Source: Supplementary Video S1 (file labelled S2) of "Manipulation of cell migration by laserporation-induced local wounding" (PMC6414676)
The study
The authors place Dictyostelium discoideum amoebae on carbon-coated coverslips, lightly compressed under agarose. A brief laser pulse focused on the carbon beneath a cell opens a small pore in its membrane (laserporation). They film how cells behave after local wounding.

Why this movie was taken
If it is S1, one migrating cell is followed while laserporation is applied five times at its anterior region. White dots mark the wound positions. The view appears to be bright field, with no fluorescent marker. It is a single panel; the image sits at different places on a black canvas, probably because the stage, and not the fixed laser spot, was moved. The printed clock runs from 0 to 468 sec, about 2 s per frame (the S1 caption says 10-s intervals). No scale bar is visible in the frames seen.

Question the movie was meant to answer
What, if anything, happens to the shape, speed and direction of movement of a migrating cell after each local wound?

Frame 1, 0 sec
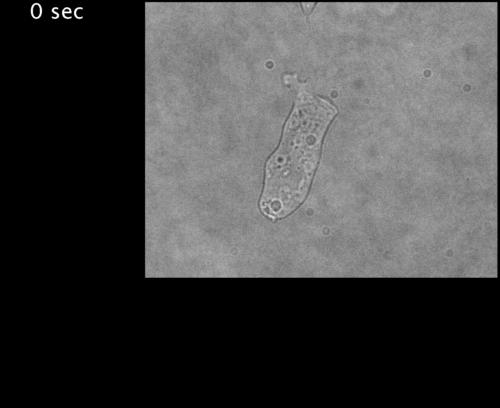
A single Dictyostelium amoeba, lightly flattened under agarose, is in its elongated, polarised crawling form before any visible wound, as no wound-marking dot has appeared. In such cells, Arp2/3-driven actin polymerisation is known to push out the front, while myosin II contracts the cortex at the rear and sides. Excitable Ras/PI3K signalling and the cortex's own memory keep one end dominant.

The experiment will probably puncture the membrane near that leading end. From other work, a pore lets in Ca2+, which triggers membrane plugging and transient actin assembly at the wound within seconds. The question is whether this local damage also disturbs the front and makes the cell slow, turn or reverse.

Here the cell's long, nearly parallel sides fit a polarised cortex. Refractile vesicles and vacuoles fill the body, and a large round vacuole, possibly part of the contractile vacuole system that expels water, lies at the smooth, rounded end. The opposite end is broad and angular, with a small irregular projection that could be a pseudopod or a retracting tail remnant. One unlabelled bright-field frame cannot settle which end leads; displacement will. Only the tip of what is probably a neighbouring cell enters the field, so this amoeba is moving essentially alone.

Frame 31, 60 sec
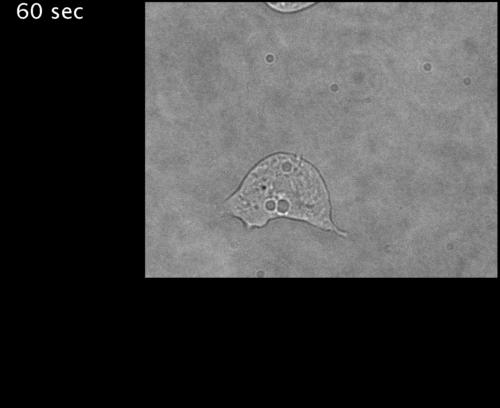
The amoeba is wounded at its leading pseudopod, gives up that front and begins to repolarise away from it. The irregular projection is now identifiable as a pseudopod: it widens and fills with cytoplasm over the first 10 sec. The wound mark lands in it at 12 sec, while the cell is still edging that way. The pseudopod rounds off by 18-20 sec and has withdrawn by about 30 sec, leaving fine retraction fibres that shorten as the margin pulls in. The former rear, meanwhile, sprouts projections on both flanks from about 18 sec, and by 60 sec the cell is a fan with two opposing horns and a smooth, arched new rear. Its centre has moved about half a cell diameter away from the wound.

Most of the change is retraction; the edge between the horns barely advances, so no single front has won. In other work, the pore closes within 2-3 sec and repair actin peaks near 6 sec (PMC9564287), so this turn outlasts repair. Cells wounded at the front are known to retract it and leave in the opposite direction, even without myosin II (PMC9895069). Actin assembly has therefore probably collapsed here and restarted elsewhere, with myosin II at most assisting. Two large vacuoles still lie near the former rear.

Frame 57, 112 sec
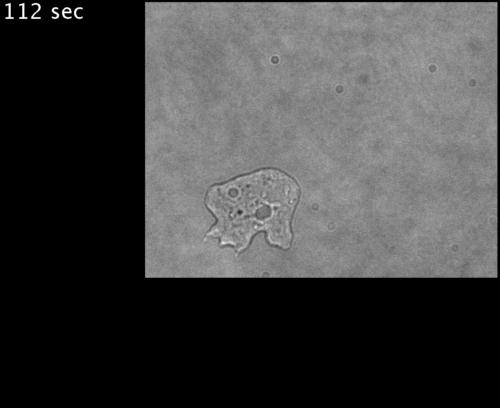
The amoeba resolves the contest between its two horns and keeps crawling away from its wounded old front, though without settling on one leading pseudopod. The tapered horn loses: it shortens to a stub by 78 sec and is gone by 86 sec, probably reeled in by myosin II as its adhesion releases. The opposite horn broadens, and small, spiky projections spread from it along the former concave edge, as if actin assembly were firing at many sites at once. From 94 sec, protrusion concentrates in two lobes separated by a cleft, while the broadened horn's flank becomes smooth. The arched rear follows, so the whole cell has now moved modestly, not just changed shape.

The smaller of the two adjacent vacuoles vanishes by 66 sec without its neighbour growing. The larger one collapses to an irregular remnant at about 74 sec, refills, and collapses again between 94 and 96 sec before swelling once more by 112 sec. This repeated loss and refilling suggests contractile vacuole discharge, though expulsion itself is not seen.

No second mark appears, so this competition is probably the continuing aftermath of the wound at 12 sec, combined with ordinary pseudopod splitting.

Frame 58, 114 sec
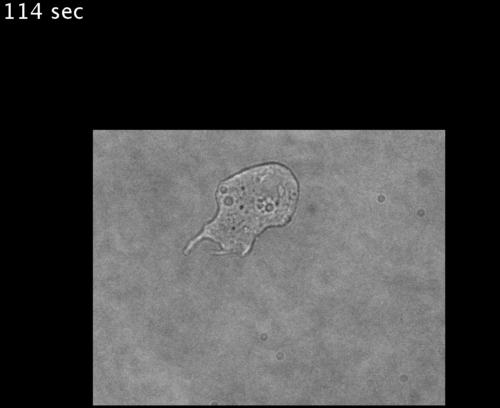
The amoeba drops one of its two competing lobes and concentrates on the other, but that does not yet make a stable front. The smooth lobe beyond the cleft has been pulled in to a rounded flank, probably by cortical myosin II. The surviving spiky lobe is drawn into a narrower neck. Its tip carries a long, thin arm and a fine strand beside a new concavity, which looks like a pseudopod that spread and then partly withdrew around its adhesions. The arched opposite side has barely moved.

The large central vacuole is gone, and a cluster of small ones sits near its place. This suggests contractile vacuole discharge and refilling, though the expulsion itself was not seen.

This is a lot of remodelling for 2 sec. Because the stage was also moved here, unrecorded time may separate the frames, so speeds cannot be trusted. No wound dot is visible, so the lobe loss cannot be attributed to laserporation.

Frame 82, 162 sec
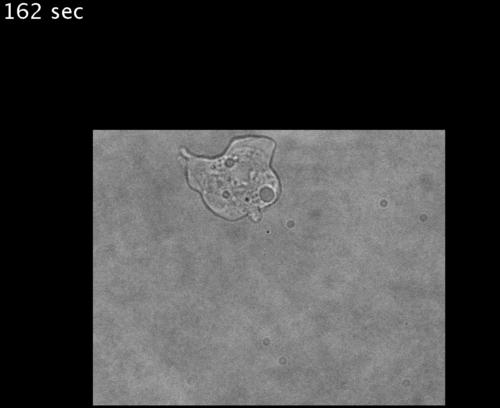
The amoeba abandons its front after a second wound there and builds a new one on a flank farther back. The mark, at 122 sec, lies at the base of the spiky lobe, toward which the cell had been moving. The lobe's long arm was already shortening, so the wound did not start that withdrawal. The larger response lags: the body stays almost still for about 15 sec, then by 146 sec the old front is blunt and trails retraction fibres, while pointed projections erupt from the flank. By 162 sec these have given way to a broad lobe and a horn, the old front is a smooth rear, and the body has shifted away from the wound.

The turn is closer to a right angle than a full reversal, but it repeats the retreat that followed the wound at 12 sec, making chance turning less likely. Ca2+ entry and repair actin probably disrupt the front first. In other work, wound actin forms almost normally without PI3K (PMC9564287) and escape does not need myosin II (PMC9895069), so neither need drive the switch.

The small vacuoles merge, vanish as one large vacuole between 142 and 144 sec, then refill, which strengthens the contractile vacuole reading.

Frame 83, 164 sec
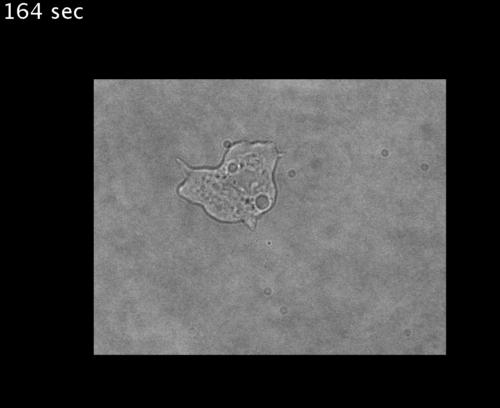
The amoeba keeps its new polarity but refines it: the broad lobe still leads, the thick horn thins to a fibre, and a blunt lobe pushes out just beside its base. Measured against the dark speck outside the rear, probably fixed to the substrate, the broad front and this lobe have both advanced, and the whole cell has moved about a tenth of its diameter. The front's smooth edge is now scalloped, with a fine spike at its corner. This suggests actin assembly breaking into several small bursts, while the horn drains back toward the body around its adhered tip.

The rear stub becomes pointed and the body follows modestly away from the wound at 122 sec, consistent with contractile rear retraction. The large vacuole near the rear remains, perhaps slightly smaller but not discharged.

The field was repositioned here, so extra time may have passed and speed is unreliable. The ring beside the front is fixed to the camera, so it is not an expelled vesicle. No new wound mark is visible.

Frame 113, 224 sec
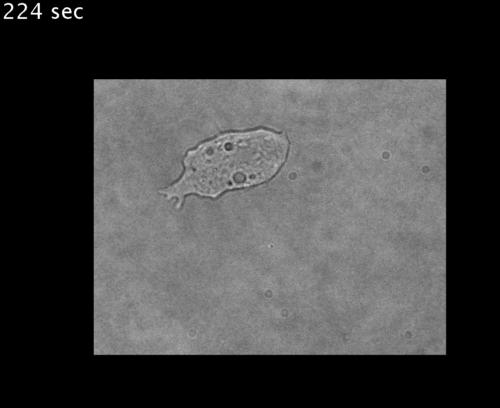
The amoeba takes a third wound at its leading side and reverses away from it. Before this it was already shifting its front: the forked pseudopod of 174 sec thins to fibres by about 180 sec, and a horn grows at each end of the leading margin, with the body following one of them. At 190 sec the wound mark lands at that horn's base.

The response again lags. The body creeps on for about 10 sec while a spike shoots up beside the wounded horn, then both withdraw by about 208 sec, leaving fine retraction fibres. The body streamlines by 214 sec. Then the end away from the wound extends a branched projection beyond its earlier limit, while the wounded end rounds and draws back, so the projection is a new pseudopod, not a dragged tail.

The leading site thus fails a third time after a pulse, which fits wounding suppressing local actin assembly and freeing protrusion elsewhere. In other work, cells wounded at the front retract it and leave the opposite way (PMC9895069). The spike beside the wound shows that protrusion nearby is not blocked at once.

The large vacuole is lost between 186 and 188 sec, before the pulse, and small ones merge again by 214 sec, consistent with another contractile vacuole cycle. The dark ring now inside the outline is the earlier optical ring, overlapped by the cell.

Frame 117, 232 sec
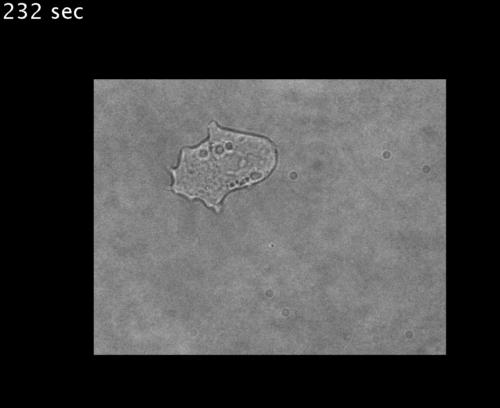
The amoeba carries through the reversal that followed its third wound, but swaps its narrow leading pseudopod for a broad front with flank horns. The smooth, rounded rear draws in steadily, consistent with cortical contraction pushing cytoplasm forward. At the other end the forked pseudopod thins to fine fibres and mostly withdraws by 232 sec, while the margin beside its base fills forward and becomes scalloped and angular.

From about 228 sec pointed projections grow on both flanks and pass their earlier limits, so they are new protrusions, not just corners left by shrinkage. The cell becomes shorter and wider, much as at 60 sec, also some 40-50 sec after a front wound. Actin assembly has probably dispersed from one tip to several competing sites. The body as a whole still moves away from the wound of 190 sec, and no new mark is visible.

The large flank vacuole shrinks slightly by 230 sec and is gone 2 sec later, leaving a row of small ones and an oval one nearer the rear. This abrupt loss suggests contractile vacuole discharge, although expulsion itself is not seen.

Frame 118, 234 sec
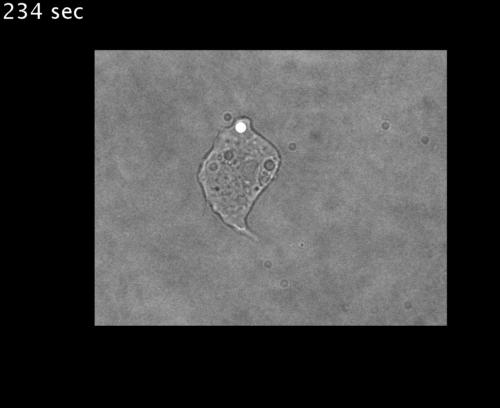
The amoeba turns its two flank horns into the ends of a new axis, and its fourth wound mark now lies in one of them. That horn has widened into a blunt, clear-tipped lobe, while the opposite horn has become a tapered projection reaching beyond its earlier limit. Measured against the small substrate speck, the blunt lobe's tip has barely shifted, but the old rounded rear has drawn in substantially. Myosin II contraction there has probably pushed cytoplasm into both horns. The former broad front has lost its spikes and become a gently curved flank, so actin assembly has probably faded there.

This is too much for 2 sec, and the repositioned field suggests unrecorded time. If the mark shows the laser pulse as it lands, this turn preceded the wound; the response can only be judged from what follows. The wounded lobe is probably the new front, though which end leads is not yet shown.

A round vacuole beside the retracted rear suggests the contractile vacuole is refilling.

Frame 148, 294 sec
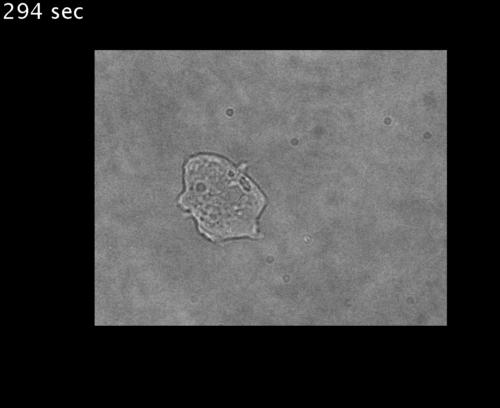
The amoeba pulls its wounded lobe in and moves modestly away, but no replacement front lasts. By 244 sec the lobe has narrowed to a point; it blunts by 254 sec, and this margin then recedes steadily into a smooth, arched edge. If it was the front, as I suggested, it stopped leading after the wound. The opposite tapered projection also withdraws within 10 sec, so polarity did not simply flip end to end.

Small projections instead break out around the margin by 254 sec. A broad lobe advances from the former front's flank at 264 sec, gives way to a horn, and then two points form away from the wound at 284 sec, only to shorten. Retreat is slower than after the earlier wounds: only about a tenth of a cell diameter in 40 sec and under a third in 60 sec. Wound Ca2+ and repair actin probably disrupt the local front, leaving actin assembly to fire at scattered sites. The direction matches the three earlier retreats, although the cell's course just before this pulse is uncertain.

Continued motility without swelling suggests the membrane resealed. The old-rear vacuoles enlarge and shrink, whereas one across the body persists, so it may not be contractile.

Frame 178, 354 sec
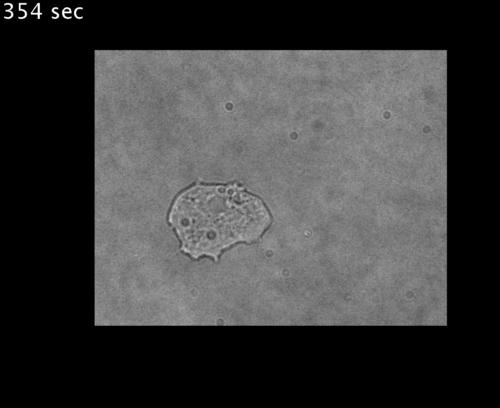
The amoeba finally holds a direction: it keeps crawling away from its smooth, arched edge, the margin wounded at 234 sec, which now acts as a true rear. So although single protrusions failed after that wound, as I noted, the new polarity outlasted them. Against the substrate specks the rear draws in from the start, while the opposite margin at first mostly spreads sideways, making a fan with two horns and a spiky edge by 314 sec. Both horns then lose: one blunts into a lobe, the other thins to a fibre that shortens. From 334 sec, actin assembly probably concentrates at one front corner, where a scalloped, spiked lobe advances, though the body as a whole has slowed.

A knobbly tail remnant and a cluster of changing small vacuoles stay together at the rear, fitting a rear contractile vacuole system. The round vacuole across the body persists and is carried forward, so it is more likely endocytic; a second one enlarges nearby. No new wound mark is visible, so this is either the tail of the escape from the last wound or undisturbed migration.

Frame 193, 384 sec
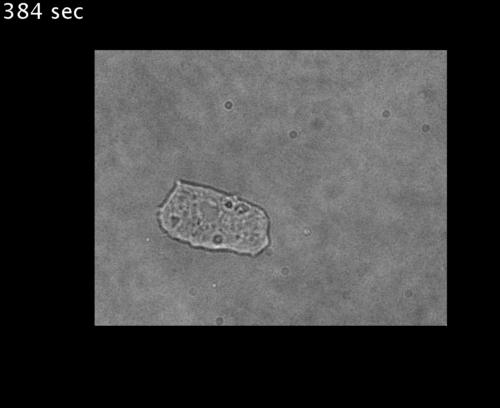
The amoeba loses the direction it had just gained and reorganises across it, so the steadier spell I described was brief. The scalloped front lobe smooths and then shortens, and by 374 sec that margin has become a flank. Two ends compete instead. The end farther from the former lobe forms a point and then a second corner, and the gap beside them fills to leave a blunt edge. The end beside the old lobe sends up a corner horn by 374 sec, then bulges past its earlier limit through 384 sec as the other end draws in slightly. It is probably the next front, with actin assembly moving there while tensioned flanks straighten the cell into a stretched form. Net displacement is small.

No wound mark appears in the cell, and the bright specks outside it drift, so this looks like a spontaneous turn.

In the cluster by the tail remnant, a vacuole swells until 368 sec and is gone by 374, fitting contractile vacuole discharge. One of the two round vacuoles also shrinks and deforms by 380 sec, so its endocytic identity is uncertain.

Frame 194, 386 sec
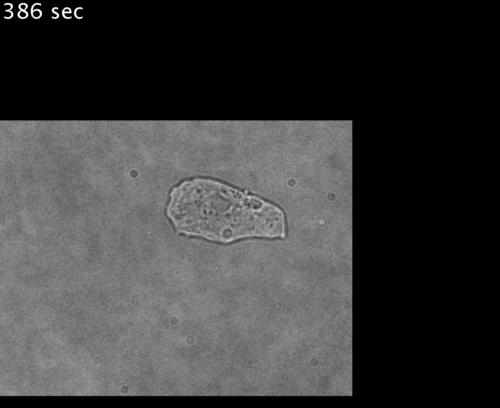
The amoeba strengthens the end I had picked as its probable next front. Its corner horn has been absorbed into a broad, rounded edge with small scallops, while the opposite end has narrowed to a wedge with one sharp corner. Arp2/3-driven actin assembly is probably firing in several small bursts along the broad end, and myosin II is drawing in the flanks of the tapering one. Against two bright specks outside the cell, the broad end advances modestly and the wedge tip hardly moves. Those specks drift, and the wedge also lengthens relative to the vacuoles, so it could still be protruding; the leading end remains unproven.

The field was repositioned here, so time may be missing and speed is unreliable. The shift may prepare another pulse, but no wound mark is evident, so this change cannot be attributed to laserporation.

Beside the tail remnant, the distinct vacuoles have become a crowded, elongated cluster, consistent with contractile vacuole remodelling. The round vacuole near the opposite flank persists.

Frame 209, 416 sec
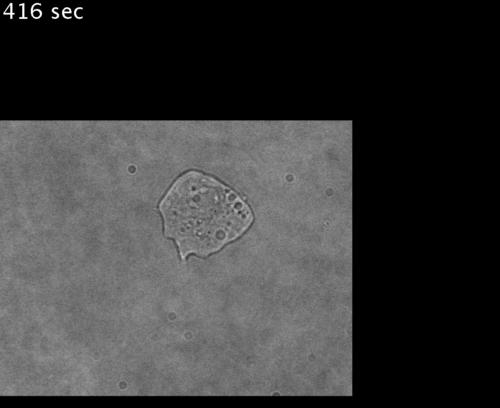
The amoeba settles its end-to-end contest, and is then wounded for a fifth time, at a corner of the winning end. First the wedge becomes the rear: its tip rounds by 392 sec and draws in far more than the specks drift, probably under myosin II contraction, and the body moves toward the broad end, confirming my pick of the front. Actin assembly probably flickers there without one site taking over. Two corner points flank a notch by 394-396 sec, and a flank point extends by 400 sec, carries fine fibres until 406 and then rounds off.

The mark lands at 408 sec, just inside the foremost corner. Within 2-4 sec that corner bears forked fibres outside a margin that is no longer advancing, as if it were beginning to withdraw around its adhesions. The body slows almost to a stop over the next 6 sec, and by 416 sec protrusion has shifted to a pointed lobe on the adjoining flank. The cell is now short and wide, as after earlier wounds. It has not yet clearly reversed.

A rear vacuole swells until 400 sec and is gone by 402, leaving smaller ones that enlarge again, fitting another contractile vacuole discharge about 30 sec after the last. The round flank vacuole persists, suggesting a different compartment.

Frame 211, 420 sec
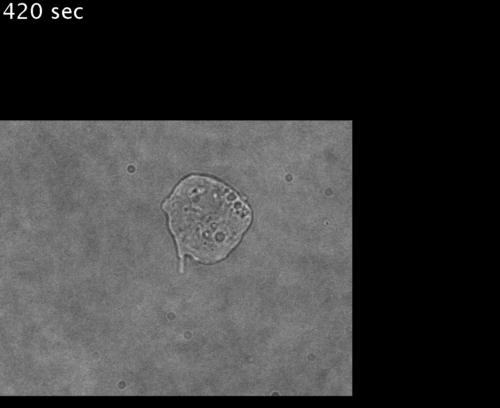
The amoeba begins to back away from its fifth wound, made about 10 sec earlier. The corner that carried the mark draws in to a small knob, and the body rounds up toward the opposite margin. It also withdraws most of its pointed lobe, beside that corner, while the lobe's tip shoots out as a thin process. By 418 sec the process reaches clearly past the lobe's earlier limit, then hardly grows to 420 sec. It is therefore more than a retraction fibre left by a shrinking edge. It is probably a filopodium, a formin- and VASP-driven actin bundle, known to grow this fast in Dictyostelium, although a thin strand previously out of focus could look similar.

At its base the notch straightens. The margin on the process's other side bulges into a smooth arc, while the opposite edge recedes by more than the specks drift. Cortical contraction is probably pushing cytoplasm into that bulge, which may become the next front.

The rear vacuole cluster and the round flank vacuole persist. The retreat of the marked corner fits the earlier wound responses; the thin process has no such precedent here, so its link to the wound is a guess.

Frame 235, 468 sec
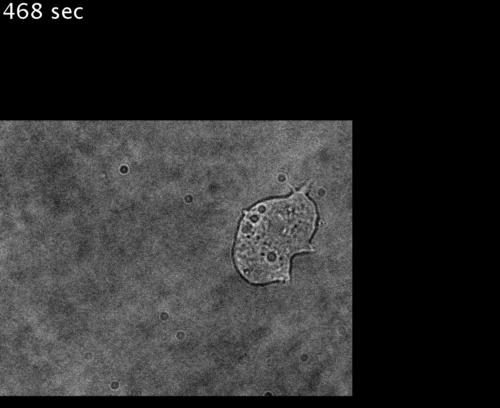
The amoeba completes its reversal from the wound at 408 sec and makes its most sustained crawl, toward the side that had been its rear. Against a nearly stationary substrate speck, it travels about three-quarters of a cell diameter between 420 and 460 sec, roughly twice its pace before the wound, then nearly stalls. The wounded corner stays behind as a knob at the wound site until about 424 sec and is then reeled in, as if it had become an adhered tail.

The thin process is gone by about 428 sec, and the bulge beside it did not become the front, as I had suggested. Instead lobes erupt on the flank near the vacuole cluster and merge into an angular front by 444 sec. By 452 sec it has split around a deep cleft. One lobe thins to a horn and shortens to a corner, while the other broadens and ends with forked fibres, probably as Arp2/3-driven actin assembly concentrates there. The new rear becomes smooth and arched.

The body streams past the tail remnant and vacuole cluster, leaving them at the new rear, as if anchored; the round vacuole travels forward. A large vacuole gives way to smaller ones between 452 and 460 sec, suggesting another contractile discharge.

This is the clearest of the five retreats, and fits the escape reported after anterior wounding (PMC9895069).

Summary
A crawling Dictyostelium amoeba moves by letting one region of actin-driven protrusion dominate while the contractile cortex draws in the rest. This cell was wounded five times, at 12, 122, 190, 234 and 408 sec, each time at or near a leading protrusion, and each time it left the wounded side. After the first wound the pseudopod rounded off by 18-20 sec, and the cell backed away through a two-horned fan (60 sec). After the second it paused, then a flank lobe took over by 162 sec. The third wound, after an unmarked shift of the front (174-188 sec), was followed by a reversal by 224 sec. The fourth lobe narrowed by 244 sec, but replacement protrusions failed until the cell crawled slowly off (294-354 sec). It then nearly stalled and reorganised without a mark (354-384 sec). After the fifth wound it stopped, reversed and made its most sustained crawl (420-460 sec). It never swelled, and its outlined area stayed nearly constant, suggesting that the pores resealed. Vacuoles filled and vanished throughout, probably contractile vacuole cycles. Actin, myosin II and Ca2+ were inferred, not imaged.

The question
Yes for direction and shape, partly for speed. By 40 sec after each pulse the cell's centre had moved away from the wound, by about 0.5, 0.2, 0.3, 0.1 and 0.6 cell diameters in order. In the first, second, third and fifth cases it had been heading toward the wound site beforehand; the course before the fourth is uncertain. The response usually lagged by about 6-20 sec, and the turn ranged from about a right angle (second) to near reversal (third and fifth). Away from the wounds, stretches of clear movement almost always continued forward for the next 40 sec. Spontaneous reorganisation also occurred, mainly at 354-384 sec when the cell was barely moving. The wounded protrusion usually blunted and became a smooth rear, with new protrusions on a flank or the far side. Speed first fell and later often rose: the last escape was about twice as fast as before its wound, but the fourth was slow. With one cell and no mock pulse here, cause is strongly suggested, not proved. Other work reports the same escape after anterior wounds (PMC9895069). Repositioning may hide time, some frames repeat, and there is no scale bar, so absolute speeds are not given.

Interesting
1. The cell often turned through a short, wide form with competing corners (60, 232 and 416 sec), each within 50 sec after a front wound, rather than flipping end to end. Repolarisation may pass through a multi-front state. Escape is reported without myosin II (PMC9895069), and wound actin forms almost normally without PI3K (PMC9564287), so neither is likely to be the switch. Confidence: moderate for the shape, low for the mechanism. Test: image actin, Ras and membrane-tension reporters in wounded and mock-pulsed cells.

2. Large vacuoles vanished within a frame or two (72-74, 94-96, 142-144, 186-188, 230-232, 372-374, 400-402 and perhaps 452-460 sec), suggesting contractile vacuole discharge that continues through turns and wounding. The loss at 186-188 sec came before a pulse, so these events do not simply follow wounds. Confidence: fairly high for cycling, low for any link to wounding. Test: label the contractile vacuole with dajumin-GFP, vary osmolarity, and compare cycle timing with and without pulses.

3. In the last escape the tail remnant and vacuole cluster stayed behind while the body streamed past (428-468 sec), and the wounded corner first remained at the wound site as a knob. A round vacuole travelled forward. In other work the contractile vacuole is found at the rear of migrating cells (PMC9344532). Cortical adhesion may tether both the cluster and the wounded edge. Confidence: low to moderate. Test: combine vacuole and fluid-phase dextran labels with adhesion imaging, and examine adhesion or myosin mutants.

